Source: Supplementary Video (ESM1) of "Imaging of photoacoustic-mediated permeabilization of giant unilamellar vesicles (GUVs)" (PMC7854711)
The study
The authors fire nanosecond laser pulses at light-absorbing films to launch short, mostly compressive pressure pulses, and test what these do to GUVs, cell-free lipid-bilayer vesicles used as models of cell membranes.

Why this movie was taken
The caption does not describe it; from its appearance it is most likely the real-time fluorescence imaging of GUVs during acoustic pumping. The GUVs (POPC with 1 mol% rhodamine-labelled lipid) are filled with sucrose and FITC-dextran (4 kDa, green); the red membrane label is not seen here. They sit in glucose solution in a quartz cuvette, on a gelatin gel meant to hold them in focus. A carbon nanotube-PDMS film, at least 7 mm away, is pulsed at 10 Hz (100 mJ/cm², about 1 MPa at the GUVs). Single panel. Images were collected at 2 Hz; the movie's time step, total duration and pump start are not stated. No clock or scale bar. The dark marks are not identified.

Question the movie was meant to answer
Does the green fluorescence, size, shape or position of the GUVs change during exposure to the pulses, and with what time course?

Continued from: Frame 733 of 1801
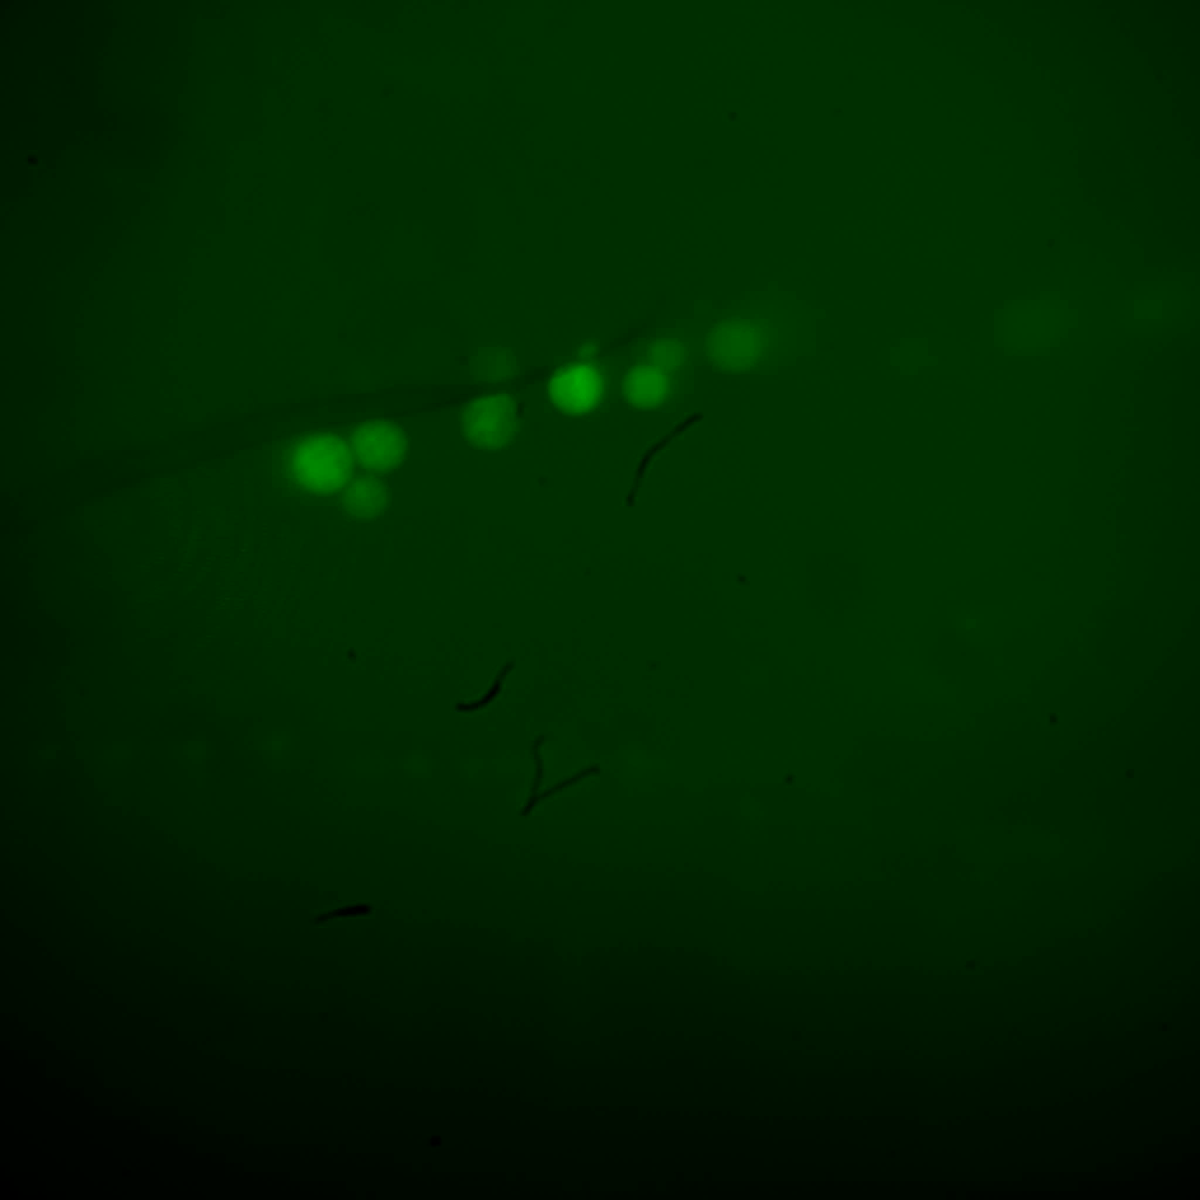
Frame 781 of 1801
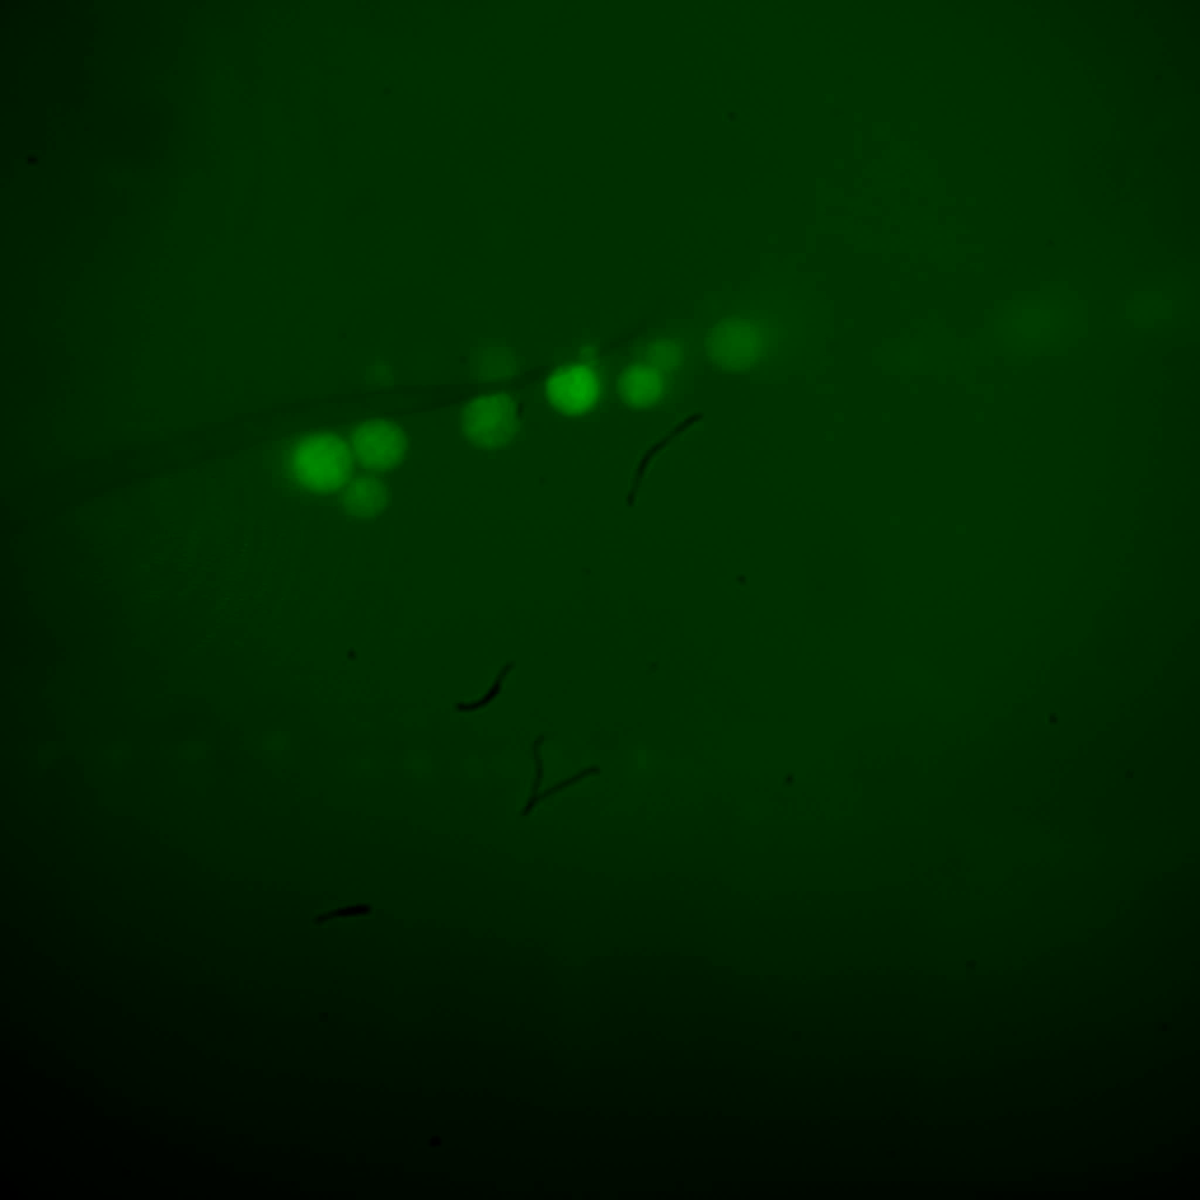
The vesicles keep their barrier through this short interval: each in-focus lumen stays round, similar in size and full of dextran, with no clear extra dimming. The bright traveller and its smaller neighbour continue creeping toward the lone vesicle, by about a tenth of a diameter or less, roughly their earlier average pace. The trio and the lone vesicle barely move, so local attachment probably still decides which vesicles yield to a weak force.

The faint drifter that had turned out of the lower field, probably an out-of-focus vesicle, now crosses toward the row by about four diameters of the bright vesicle, its speed roughly doubling, and is lost as it nears the dim bodies beyond the row. Its continuous, accelerating path, much faster than the row's creep, is strong evidence for flow in the medium, though it cannot distinguish streaming from convection. It may have left focus or become too faint against those bodies; nothing shows that it burst.

The grainy patch beyond the row waxes and wanes without a neighbouring lumen emptying, so it is probably compression noise rather than released dextran.

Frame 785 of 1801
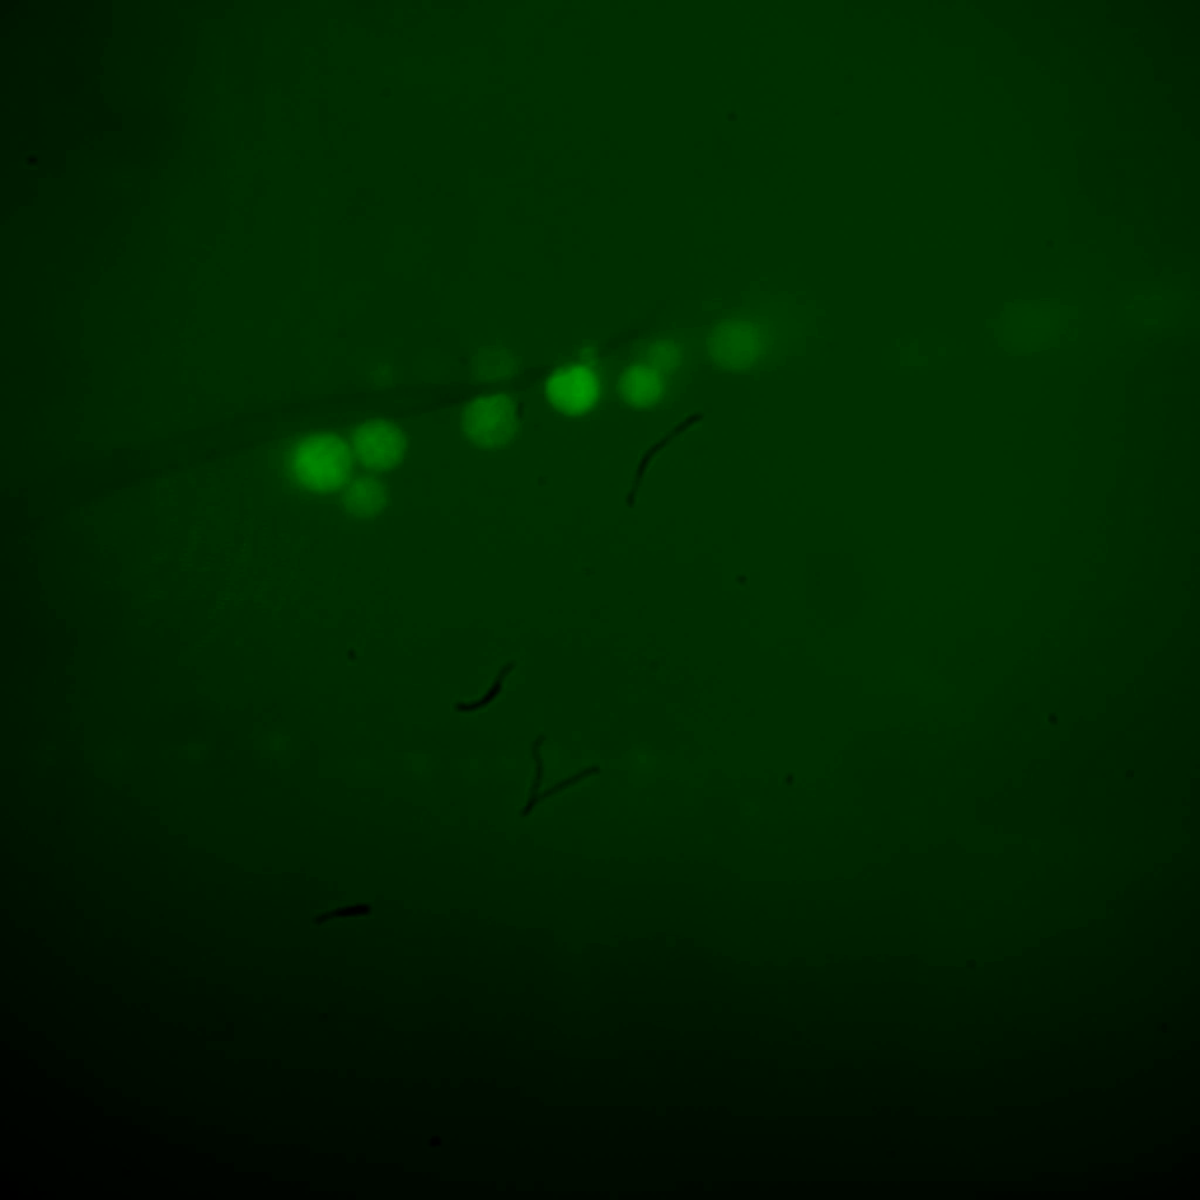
The vesicles do not visibly respond over these few frames. The trio, the lone vesicle, the bright traveller with its satellite and its smaller neighbour all keep their positions, round outlines and dextran-filled lumens. Nothing suggests that a bilayer has opened or ruptured, and the creep is too slow to register over so short a time.

The grainy patch beyond the row disappears abruptly while every nearby lumen stays filled. This strengthens the view that it was compression noise, since released dextran would spread and fade by diffusion rather than vanish at once across a wide area. The dim bodies beyond the far vesicle and the faint line of spots in the lower field are redrawn or weakened at the same moment, so their altered outlines are not evidence of vesicles shrinking or bursting. The crossing body had already been lost from view before this redraw, so the redraw did not create or erase its path, and the flow it showed still stands.

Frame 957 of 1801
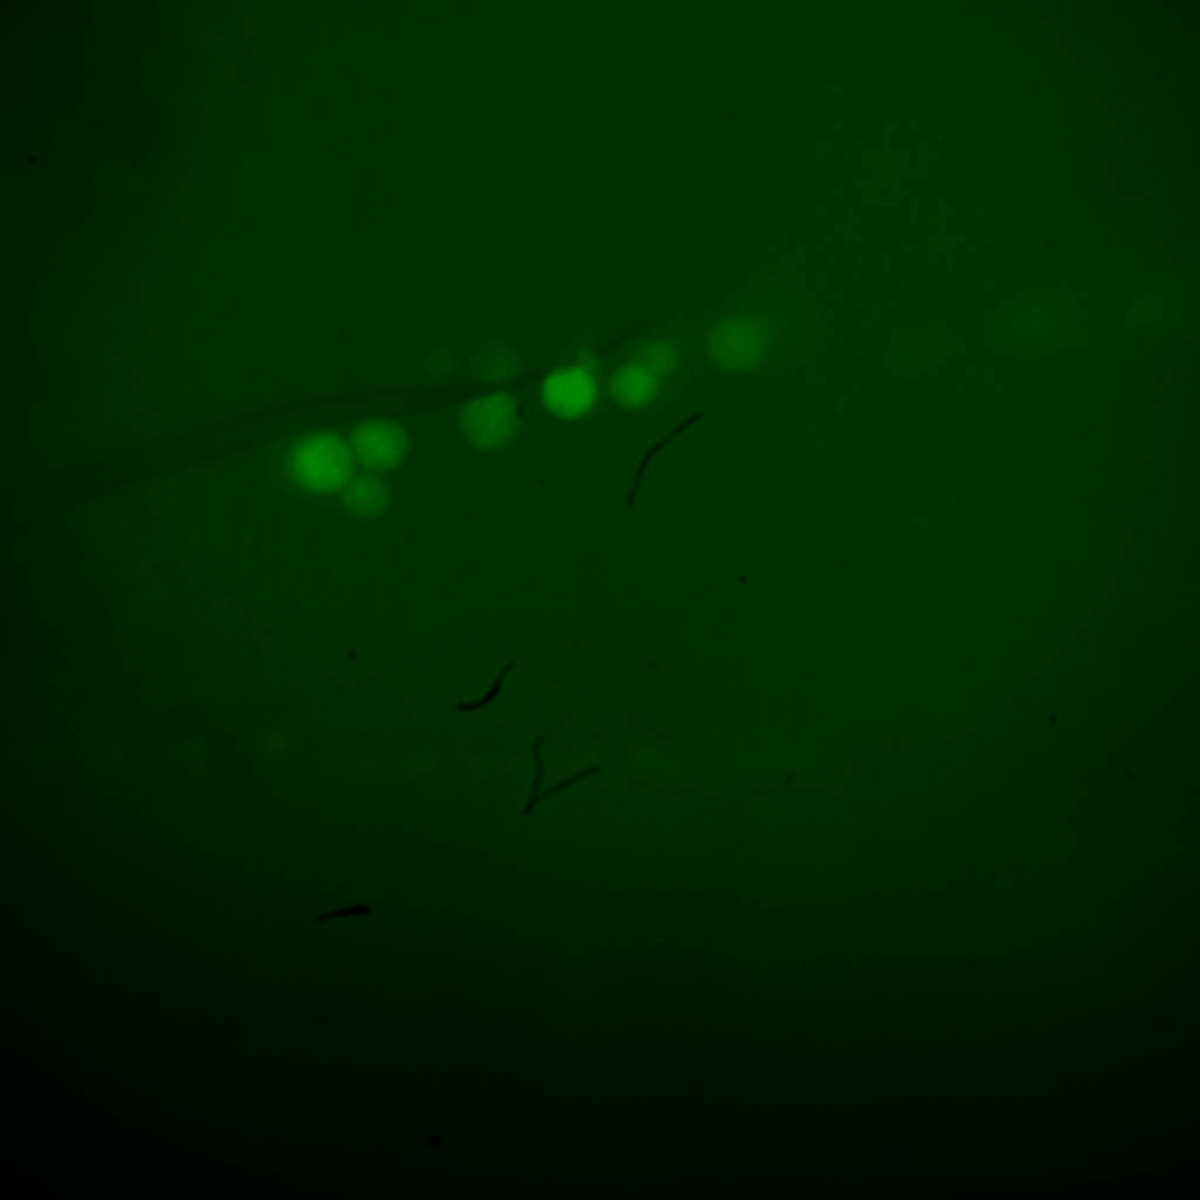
The vesicles keep their barrier: the in-focus lumens stay round, unchanged in size and filled with dextran, with about a tenth more of their signal lost and no step that would mark a pore opening or rupture.

The bright traveller has nearly stalled. It gains less than a tenth of a diameter toward the lone vesicle, mostly early on, while its smaller neighbour closes in slightly more. Adhesion to the gel, or weaker local forcing, probably now holds them; the trio and lone vesicle remain in place.

The faint body across the crease, probably an out-of-focus or weakly loaded vesicle, moves the opposite way by about one diameter of the bright vesicle, more slowly than when it passed the trio, as it approaches the dim body behind the lone one. Its steady, continuous path is hard to attribute to compression, so it strengthens the case for opposed local motion. Flow that differs with height would explain this, as in convection or acoustic streaming, though local gel movement remains possible.

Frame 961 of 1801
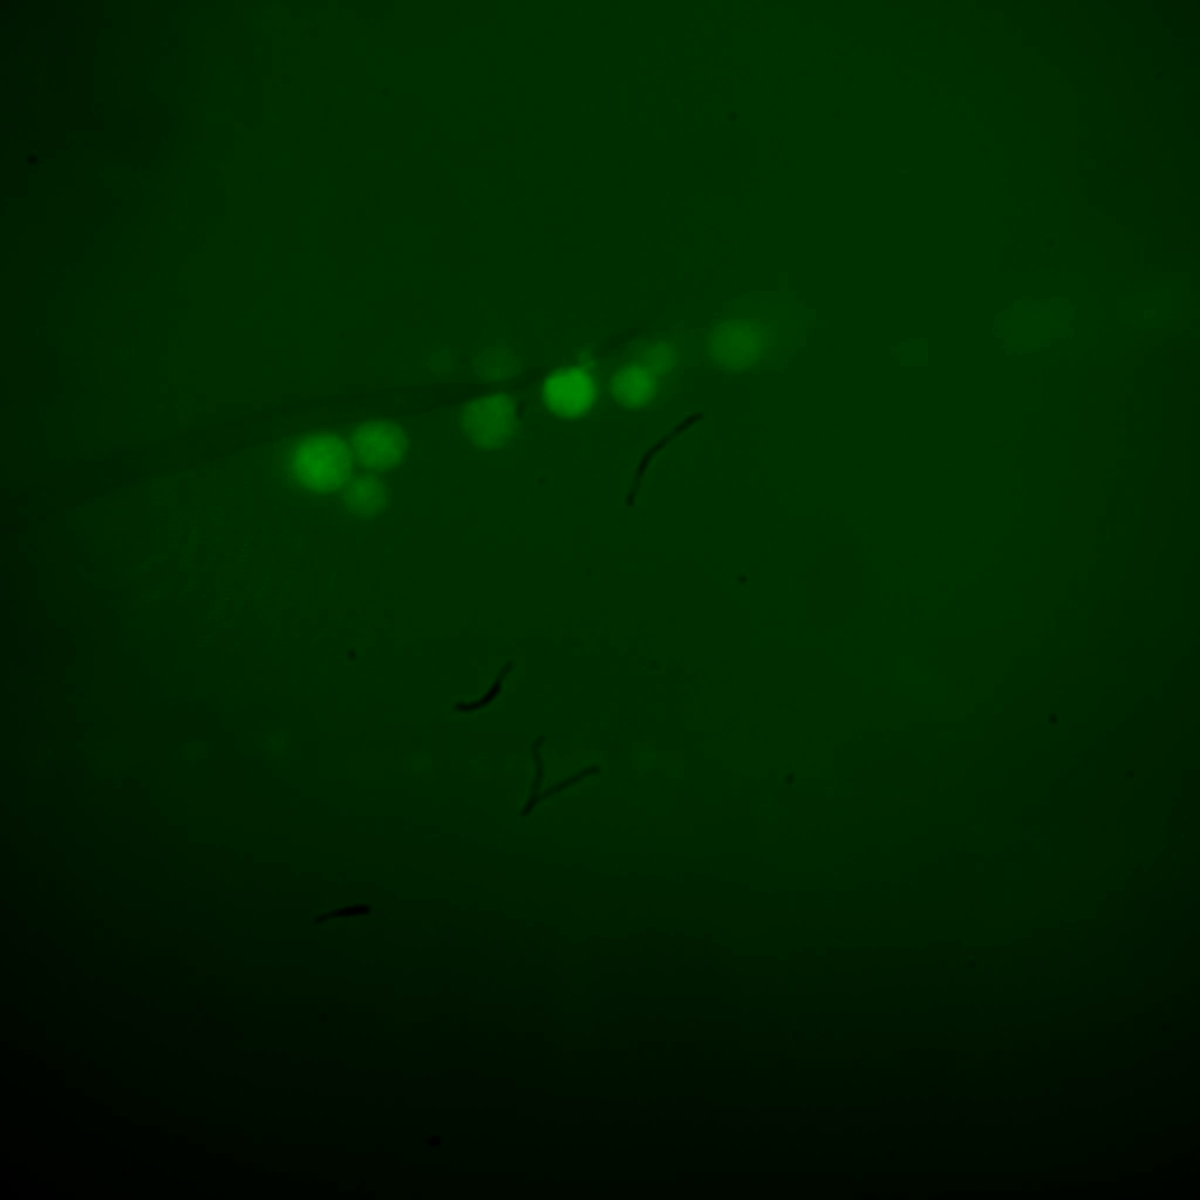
The vesicles do not visibly respond over these few frames. The trio, the lone vesicle, the stalled traveller with its satellite and its smaller neighbour all keep their positions, round outlines and dextran-filled lumens, so no bilayer has ruptured or opened widely enough to empty a compartment.

The grainy patch beyond the row vanishes at once, and the dim body nearest it, past the far vesicle, suddenly looks much smaller. Every in-focus lumen stays filled, and the faint background is redrawn across the field at the same moment, as in the earlier compression refreshes, so this is not evidence of a vesicle shrinking or leaking.

The faint body across the crease and the dim one behind the lone vesicle survive the redraw in the same places. They are therefore probably real, out-of-focus or weakly loaded vesicles, which makes the opposed drift in my last note more credible, though its cause remains unresolved.

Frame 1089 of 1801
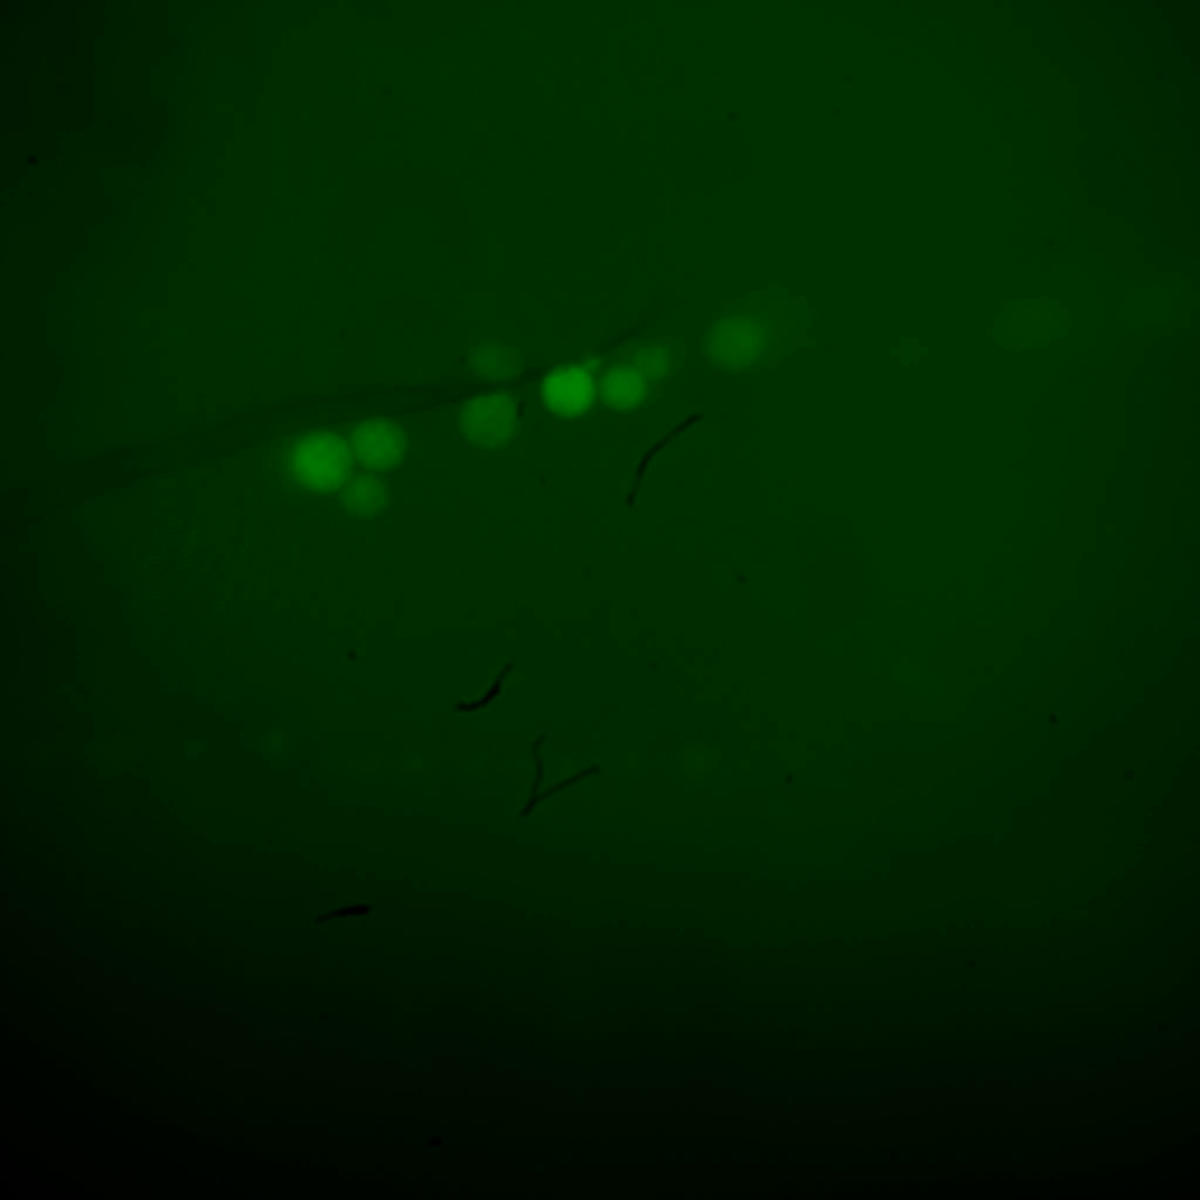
The small vesicle next to the stalled bright one keeps creeping toward it, gradually, by about a fifth of the bright vesicle's diameter, and now nearly touches it. The dim body behind the small one shifts similarly, so the two may be carried or held together. The bright vesicle barely moves, probably because it is more firmly stuck to the gel. Its satellite swings slightly back toward the small vesicle, which suits a loose tether better than steady rolling.

Across the crease, the faint body continues the opposite way at a slow, steady pace until it overlaps the dim body behind the lone vesicle. They now look like one patch, probably stacked or touching; fusion cannot be shown without the membrane label. This supports opposed motion at different heights, though its cause remains open.

The in-focus vesicles stay round and similar in size, and their dextran signal shows no sudden loss, so close approach and continued movement have not visibly breached their bilayers.

